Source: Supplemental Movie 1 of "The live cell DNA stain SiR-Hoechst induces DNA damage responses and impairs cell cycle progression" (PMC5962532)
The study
The authors film cultured human cells with or without the far-red DNA dye SiR-Hoechst (SiR-DNA), and test whether the dye affects cell cycle progression. They use hTert-RPE1 (non-transformed) and U2OS (transformed) lines that express Cyclin B1-EYFP from its endogenous locus.

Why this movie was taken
It is a vehicle control. Asynchronous hTert-RPE1 cells were given DMSO, without SiR-Hoechst, 2 h before imaging and throughout. Only one channel is shown: Cyclin B1-EYFP (green), which reports the amount and location of Cyclin B1 in each cell. There is no DNA marker. Single panel, confocal microscope, 20x air objective, 37 °C. Five sections, 5 µm apart, were taken at each time point; how they were combined for the movie is not stated. Frames are about 8 min apart; the 61 frames would cover about 8 h, part of an 18–19 h recording. No clock is printed. Scale bar 50 µm.

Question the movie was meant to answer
Without the dye, how do the level and location of Cyclin B1 change over time in individual cells, and do the cells divide?

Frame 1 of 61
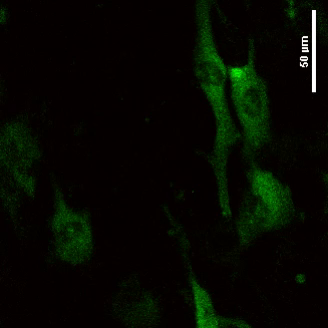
These RPE1 cells carry their cell-cycle state in the amount and location of Cyclin B1, the activating partner of Cdk1. From other work, APC/C-Cdh1 keeps Cyclin B1 low in G1; it builds up through S and G2, mostly in the cytoplasm because nuclear export outpaces import. At mitotic entry Cdk1 activates and the complex floods into the nucleus as the cell rounds up. Once all chromosomes are attached to the spindle, APC/C-Cdc20 triggers its destruction, allowing anaphase and division. Because the EYFP sits on the endogenous gene, its signal should follow natural synthesis and degradation. This DMSO control shows how that cycle runs without the DNA dye.

At the start, the cells are out of step, as expected for an asynchronous culture: several elongated cells hold clear Cyclin B1, others are faint, and the empty-looking areas may contain G1 cells below detection. In the two adjacent spindle-shaped cells, Cyclin B1 fills the cytoplasm and leaves a dimmer oval nucleus, so they are in interphase, probably late S or G2. One has a brighter patch at its edge, perhaps just thicker cytoplasm. No cell is clearly rounded with Cyclin B1 throughout, so none is evidently in mitosis yet.

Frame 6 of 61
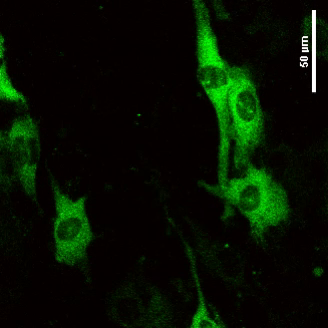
The labelled cells are still in interphase, holding Cyclin B1 in the cytoplasm. Over about 40 minutes, the two adjacent spindle-shaped cells, the spread cell below them and the isolated cell all keep a dim, sharply bounded nucleus, so nuclear export still appears to outpace import. None rounds up or floods its nucleus.

Cyclin B1 synthesis may be adding to the stronger signal, as expected for cells moving through G2, but the cells dimmed together just beforehand and then brightened together, so focus probably explains much of the rise. A few brighter spots lie over some nuclei; without a DNA or centrosome marker, their identity is uncertain.

Meanwhile the cells keep crawling: one spindle-shaped cell withdraws its thin process, and the spread cell extends a protrusion. The bright edge patch disperses as that process withdraws, which fits locally thick cytoplasm better than a stable Cyclin B1 structure. A strongly labelled cell also enters at the margin.

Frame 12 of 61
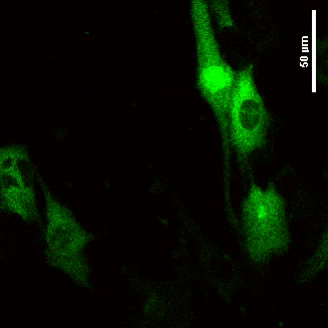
The upper spindle-shaped cell is entering mitosis: its Cyclin B1 has moved into the nucleus. The nucleus held about half the cytoplasmic level until 16 minutes ago, came nearly level with the cytoplasm at the preceding time point as its outline blurred, and then saturated as the brightest part of the cell, while the nearby cytoplasm and lower process dimmed. That speed and pattern favour redistribution of existing protein over new synthesis. Import therefore probably began just before the final surge, although thicker cytoplasm over the nucleus could add to the first rise. From other work, Cdk1 activation speeds Cyclin B1-Cdk1 import relative to export in prophase, just before the nuclear envelope breaks down. The cell is still elongated, so import precedes full rounding here.

Its touching neighbour keeps a dark, sharply bounded nucleus, so the switch is cell-autonomous. The spread cell is less clear: its nuclear outline has faded and a bright spot has appeared. It may be approaching mitosis, with Cyclin B1 perhaps at a centrosome, but thicker cytoplasm over the nucleus could look the same. The isolated cell dims without rounding, so spreading or focus is likelier than mitotic degradation.

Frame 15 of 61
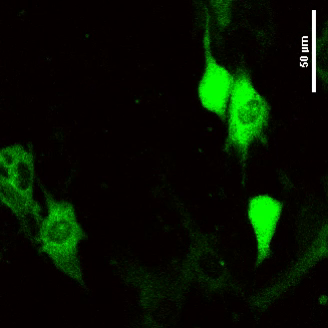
Two cells have now passed from prophase into what is probably prometaphase. The spread cell, ambiguous before, concentrated Cyclin B1 in a sharply bounded nucleus within about 8 minutes while its cytoplasm dimmed, confirming mitotic entry. Its bright spot came just before import, which fits a centrosomal pool (where active Cyclin B1-Cdk1 first appears in other human cells), but remains unproven.

In this cell and the upper spindle-shaped one, the nuclear boundary then disappears and Cyclin B1 fills the whole body, about 16 minutes after import was first seen. Nuclear envelope breakdown probably released it, though saturated signal could hide a remaining boundary. Both cells pull in their edges and processes but keep tapered tails, so rounding is incomplete. The contracted, thicker bodies look brighter without necessarily holding more protein, and nothing suggests Cyclin B1 destruction yet.

The touching neighbour and the isolated cell still exclude Cyclin B1 from their nuclei; the isolated cell's recovered signal argues against its earlier dimming being degradation.

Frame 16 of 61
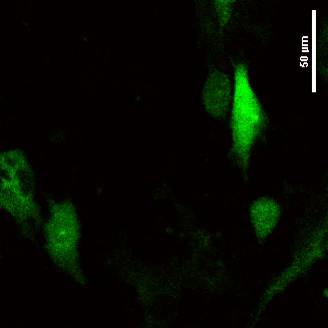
The two mitotic cells are now destroying Cyclin B1. Within about 8 minutes, the upper cell's signal falls from saturated to faint and the lower cell's drops by more than half, and both bodies stay compact and undivided. The field blurs and some interphase cells dim by up to a third, so focus contributes, but the mitotic losses are larger. Most likely APC/C-Cdc20 has become active after the spindle checkpoint was satisfied, placing the cells at metaphase or the start of anaphase. The upper cell, which imported Cyclin B1 first, has lost more; the loss is first seen about 32 minutes after import in it and about 24 minutes after import in the lower cell. In dye-treated RPE1 cells from the same study, bodies that had dimmed this far held a single chromosome plate or plates just separating, but without a DNA marker chromosome separation cannot be seen here.

The touching neighbour is probably next: its body narrows and its dark nucleus is no longer distinct, which could be the start of import, though blur or thicker overlying cytoplasm could hide it. The isolated cell's nucleus also fades and a bright spot appears over it, resembling the spread cell before import, so it may be nearing mitosis.

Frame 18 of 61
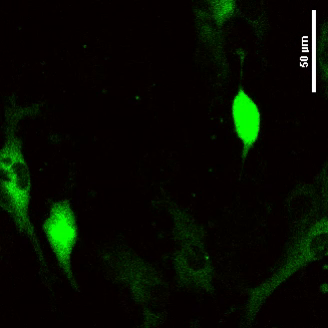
The first two mitotic cells have finished destroying Cyclin B1, while the touching neighbour and the isolated cell have entered mitosis. Within about 8 minutes, both earlier cells fall below detection while interphase cells become sharper and brighter, so focus loss cannot explain it and the degradation reading is strengthened. Import to near-complete loss took roughly 30–40 minutes. They have probably entered anaphase and divided: in dye-treated RPE1 cells from the same study, the chromosomes have separated by the time Cyclin B1 is this low. No daughters can be made out in their places here.

Over that same step, the neighbour and the isolated cell each concentrate Cyclin B1 in a sharply bounded nucleus. Both showed a bright spot and a faded nuclear outline just before import; the spot again fits a centrosomal pool. By the next time point those boundaries are gone, probably through nuclear envelope breakdown. The neighbour contracts into a compact, saturated body with thin processes at its ends. The isolated cell is less contracted, its signal grading outward from the centre, perhaps because release is recent or the middle is thicker. The other labelled cells still exclude Cyclin B1 from their nuclei.

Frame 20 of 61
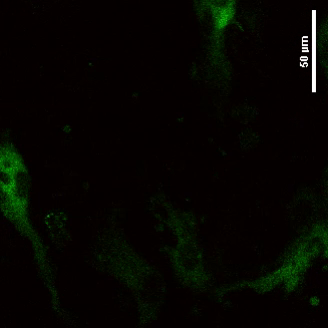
The touching neighbour and the isolated cell have destroyed their Cyclin B1, and the neighbour has probably divided. Both first finished rounding, pulling in most of their processes while still saturated, then fell to near background within about 8 minutes. Saturation could hide an earlier start to the decline. The field also blurs: interphase cells dim unevenly, the brightest by up to about half, but the two mitotic cells lose around 90% or more, which focus alone would not produce. This fits APC/C-Cdc20 switching on once the spindle checkpoint is satisfied. Import to near-complete loss took roughly 25 minutes, a little shorter than in the first pair.

In the neighbour's place, two faint, separate bodies lie along its former long axis, about 15 µm apart, as expected for daughters in late anaphase or telophase; a trace of residual signal reveals them. The isolated cell leaves a speckled patch beside a dimmer one, perhaps also two daughters; the speckles could be residual protein or autofluorescent vesicles.

The remaining labelled cells stay in interphase, and the one at the margin extends a long process.

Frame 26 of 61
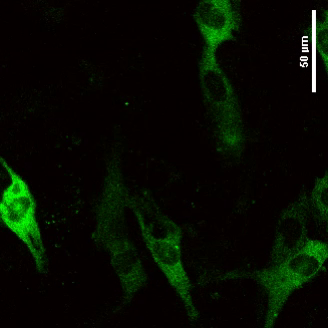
None of the labelled cells enters mitosis over these roughly 48 minutes; they stay in interphase, most keeping Cyclin B1 higher in the cytoplasm than in the nucleus. Sharper focus explains the sudden brightening at the start. The slower rise afterwards is better evidence of Cyclin B1 accumulating towards G2, and is clearest in a lower spindle-shaped cell, whose signal climbs steadily by about half over 40 minutes while the uppermost cell's barely changes. The brightest cell and the dim cell below the uppermost one rise too, although changes in cell thickness contribute.

The brightest cell is probably nearest to mitosis. It withdraws its long process into a shorter, thicker body, and a bright spot appears over its nucleus, then broadens. Earlier cells showed such a spot before import, but the nuclear rim still looks dark, so this could be overlying cytoplasm or a folded nucleus. A smaller, recurring spot beside the lower spindle-shaped cell's nucleus may be a centrosome.

The divided cells have not regained Cyclin B1, as expected in G1 with APC/C-Cdh1 active. The isolated cell's speckles briefly ring a dark centre, then scatter but persist, favouring autofluorescent vesicles over residual Cyclin B1.

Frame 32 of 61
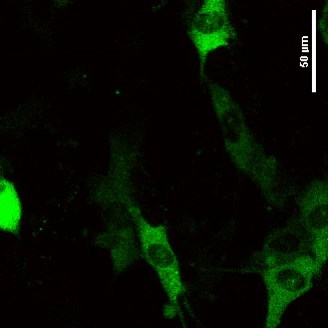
The brightest cell, flagged earlier as nearest to mitosis, has now entered it. Its nucleus still excluded Cyclin B1 about 32 minutes ago, and its outline had blurred by 24 minutes ago. Within the next 8-minute step the nucleus became saturated while the tail stayed dimmer, the same rapid import seen in the earlier four cells. One time point later the saturation spreads beyond the nucleus, probably after envelope breakdown, and the cell pulls in its processes to a compact body. It holds its Cyclin B1 about 16 minutes after import, so APC/C-Cdc20 is probably still restrained by the spindle checkpoint. A small dark pocket beside the nucleus stays dark after import, so it is more likely a vacuole or gap than nuclear material.

The lower spindle-shaped cell brightens by about a third, and the uppermost cell's cytoplasm brightens while its lower neighbour changes little. Such unequal rises favour real accumulation in G2 over focus, although thickening may add to the signal. The uppermost cell's nucleus still excludes Cyclin B1. Its neighbour crawls away, thinning their contact to a strand. The divided cells show no clear Cyclin B1 recovery, consistent with G1.

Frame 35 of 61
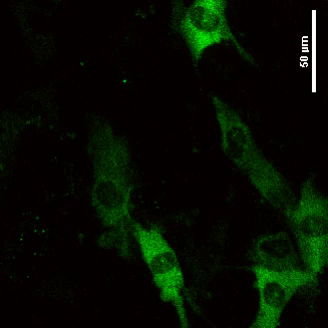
The brightest cell has probably completed its Cyclin B1 destruction. It rounds up further while still saturated, then its signal vanishes within about 8 minutes, roughly 30 minutes after nuclear import and similar to the earlier four cells. Interphase cells sharpen and brighten over that same step, so focus loss cannot explain it. The likely cause is APC/C-Cdc20, freed once the spindle checkpoint is satisfied. The cell sat at the field's edge, but about 10 µm of its body was still in view one time point earlier, it had been receding by only 1–2 µm per step, and the other cells do not shift, so leaving the field is the less likely explanation. No daughters can be identified.

The remaining labelled cells stay in interphase with dark nuclei. The lower spindle-shaped cell and its faint neighbour end brighter than they began, suggesting Cyclin B1 accumulation, although the neighbour also draws in its lobes and may be thickening. Bright spots lie over several nuclei without import following so far, which weakens such spots as a sign of imminent mitosis. The uppermost cell extends a new process as its strand to the dim neighbour fades.

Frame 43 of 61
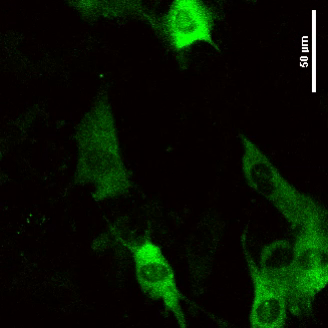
No labelled cell enters mitosis over these roughly 64 minutes; Cyclin B1 stays mainly cytoplasmic, so nuclear export still outpaces import. The uppermost cell is now probably closest to entry. Its cytoplasm climbs to saturation, well beyond the modest brightening of most other cells, so G2 accumulation is likely. It also pulls in its processes, and the thicker body adds to the signal. Signal over its nucleus rises too, but a dark rim remains, so cytoplasm above the nucleus could explain this as well as early import.

The lower spindle-shaped cell also keeps a dark, sharply bounded nucleus. Small spots over it recur for about an hour without import, further weakening such spots as a warning of mitosis. Its bright patch at one end of the nucleus grows as that end retracts, probably marking thicker cytoplasm. The dim neighbour crawls away and their connecting strand thins.

The divided cells still show no clear Cyclin B1 recovery, consistent with continued G1.

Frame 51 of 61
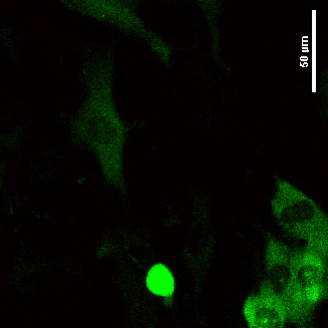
Two more cells have entered mitosis. The uppermost cell, flagged as closest to entry, first loses the contrast between nucleus and cytoplasm, then concentrates Cyclin B1 in its nucleus as its cytoplasm dims and contracts into a saturated body within about 8 minutes. Some 16 minutes later only a rounded edge remains in view, no longer saturated although other cells have brightened, and by the next time point it is gone. Cyclin B1 loss, probably driven by APC/C-Cdc20, has therefore likely begun by about 24 minutes after import, in line with earlier cells, but the cell also moves out of view, so complete degradation and division are not seen.

The lower spindle-shaped cell still excludes Cyclin B1 until its nuclear outline blurs; one time point later its centre saturates. It then pulls in most processes and rounds up, leaving a short tail. It still holds saturated Cyclin B1 about 24 minutes after import, so the spindle checkpoint probably still restrains APC/C-Cdc20, although saturation could hide early loss.

The clustered cells keep dark nuclei, so they remain in interphase. A neighbouring interphase cell extends a process toward the space the uppermost cell left. A very faint cell beneath the lower spindle-shaped cell also becomes visible, by moving in or by starting to accumulate Cyclin B1.

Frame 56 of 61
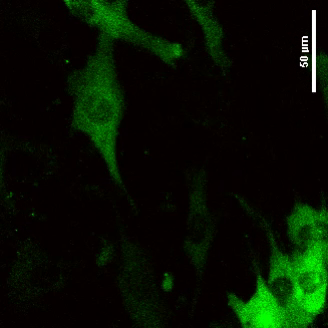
The lower spindle-shaped cell has destroyed its Cyclin B1. Still saturated roughly 24 minutes after import, it loses nearly all signal within the next 8 minutes while interphase cells brighten, so focus loss cannot explain it. APC/C-Cdc20 is the likely cause, once the spindle checkpoint is satisfied. A small body remains where a rounded lump already pressed against the cell before the loss, and it fades little over the next 32 minutes; it is more likely an attached fragment or autofluorescent debris than part of the mitotic cell. No clear daughter pair is visible, so division remains unproven.

The lowest clustered cell is probably entering mitosis. Its nucleus excludes Cyclin B1 through the preceding time point, then its centre saturates within about 8 minutes. Its cytoplasm has not clearly dimmed, so thicker overlying cytoplasm is possible. A spot lay over this nucleus for at least 24 minutes beforehand, making it at best a loose warning.

Its bright neighbour keeps a dark nucleus while its cytoplasm nears saturation, suggesting late G2. Another clustered cell extends a long, thin process. Three very faint cells lower in the field, one with a clear dark nucleus, grow slowly brighter despite the focus changes, so they are probably beginning to accumulate Cyclin B1, as expected on entering S phase.

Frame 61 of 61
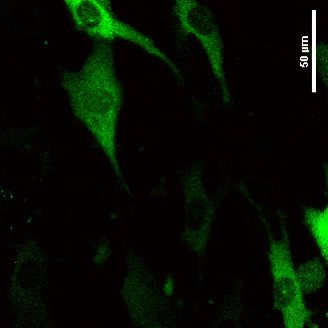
Two clustered cells run through mitosis in close succession. In the lowest one, the sharply bounded, saturated nucleus and then compaction confirm the suspected import. Its Cyclin B1 is already declining about 24 minutes after import was first suspected and is near background 8 minutes later.

Its bright neighbour blurs its nuclear outline, then concentrates Cyclin B1 in the nucleus as its cytoplasm dims. It fills and rounds up after probable envelope breakdown, then loses most of its signal within 8 minutes, about 24 minutes after import. The touching interphase cell stays bright throughout, so focus cannot explain either loss; APC/C-Cdc20 activation is the likely cause. The neighbour is left as a dim, round, undivided body, probably in late metaphase or early anaphase: in dye-treated RPE1 cells from the same study, such bodies hold a single chromosome plate or plates just separating.

The cell between them keeps a dark nucleus despite a bright spot there. The clustered cell at the field's edge probably enters mitosis last: a saturated oval, partly cut off by the edge, appears about where a dark nucleus lay 24 minutes earlier. The two uppermost cells brighten with dark nuclei, consistent with accumulation towards G2, although movement and thickness may contribute. The faint cells lower in the field keep slowly brightening.

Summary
In these RPE1 cells, Cyclin B1 builds up in the cytoplasm, enters the nucleus at mitotic entry and is then destroyed. Over about 8 h, nine labelled cells made this transition and a tenth probably started. Most had a dark nucleus and a cytoplasm that brightened slowly, consistent with G2 accumulation; the lower spindle-shaped cell rose more than threefold over about 3 h. The nuclear outline blurred, and one time point later the nucleus was saturated while the cytoplasm often dimmed, which favours import of existing protein. The nuclear boundary vanished, probably through envelope breakdown, and the cells contracted. Signal collapsed about 25–40 minutes after import, usually within one or two time points, while interphase cells kept much more of theirs. APC/C-Cdc20 activation after checkpoint satisfaction is the likely cause; in other RPE1 work, Cyclin B1 disappears rapidly at metaphase once the checkpoint turns off [PMC11445581].

Entry was asynchronous: four cells entered at about 1.5–2.2 h, one near 4 h, two at about 6–6.5 h, and two clustered cells after about 7.3 h. Places where cells had lost Cyclin B1 showed no clear recovery, consistent with G1. At least three very faint cells, of unknown lineage, brightened slowly in the last 2 h, probably starting to accumulate Cyclin B1.

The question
The movie answers this partly. Cyclin B1's level and location are clear: cytoplasmic in interphase (frames 1, 26, 43), nuclear at entry (frame 12), throughout the contracted cell (frame 15), then lost (frames 16–20, 56, 61). Seven cells lost most or all of it in full or nearly full view; the other two probably did, at the field's edge. Saturation and changing focus or thickness limit measurement of the slow rise.

Division is poorly shown. Only the touching neighbour left a probable daughter pair (frame 20), because daughters are almost invisible without Cyclin B1 or a DNA marker. In the study's dye-treated RPE1 movies, chromosome plates separate as Cyclin B1 falls away, so the same is likely here but not shown. Normal-looking Cyclin B1 cycling without the dye is supported, but this control alone cannot show the dye's effect.

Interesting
1. In all eight entering cells whose nucleus was well in view, the nuclear outline blurred one time point before saturation (for example frame 29), so import may begin gradually before its surge. Thickening cytoplasm over the nucleus could look alike; confidence is moderate. Bright spots sometimes appeared at this step (frame 16), but others recurred for an hour without import (frame 43) and are a poor warning. Faster imaging with fine z-sections and nuclear-envelope and centrosome markers would separate these.

2. Import began in still-elongated cells, and some kept tapered tails while filled with Cyclin B1 (frames 12, 15). Nuclear entry preceding full rounding is fairly certain. The tails could preserve the interphase axis: the one probable daughter pair lay along it, and in a dye-treated cell with two tails the chromosome plate lay across the tail axis. That link is a guess; imaging membrane, adhesion and spindle markers, then severing tails by laser, would test it.

3. Cells often entered mitosis close together in time: touching cells within about 40 minutes (frames 12–18), and two clustered cells within a few time points (frames 56–61). They could be sisters with inherited cell-cycle timing, or this could be chance. Confidence is low with so few cells. Tracking lineages from the previous division and comparing sisters with unrelated neighbours would distinguish them.

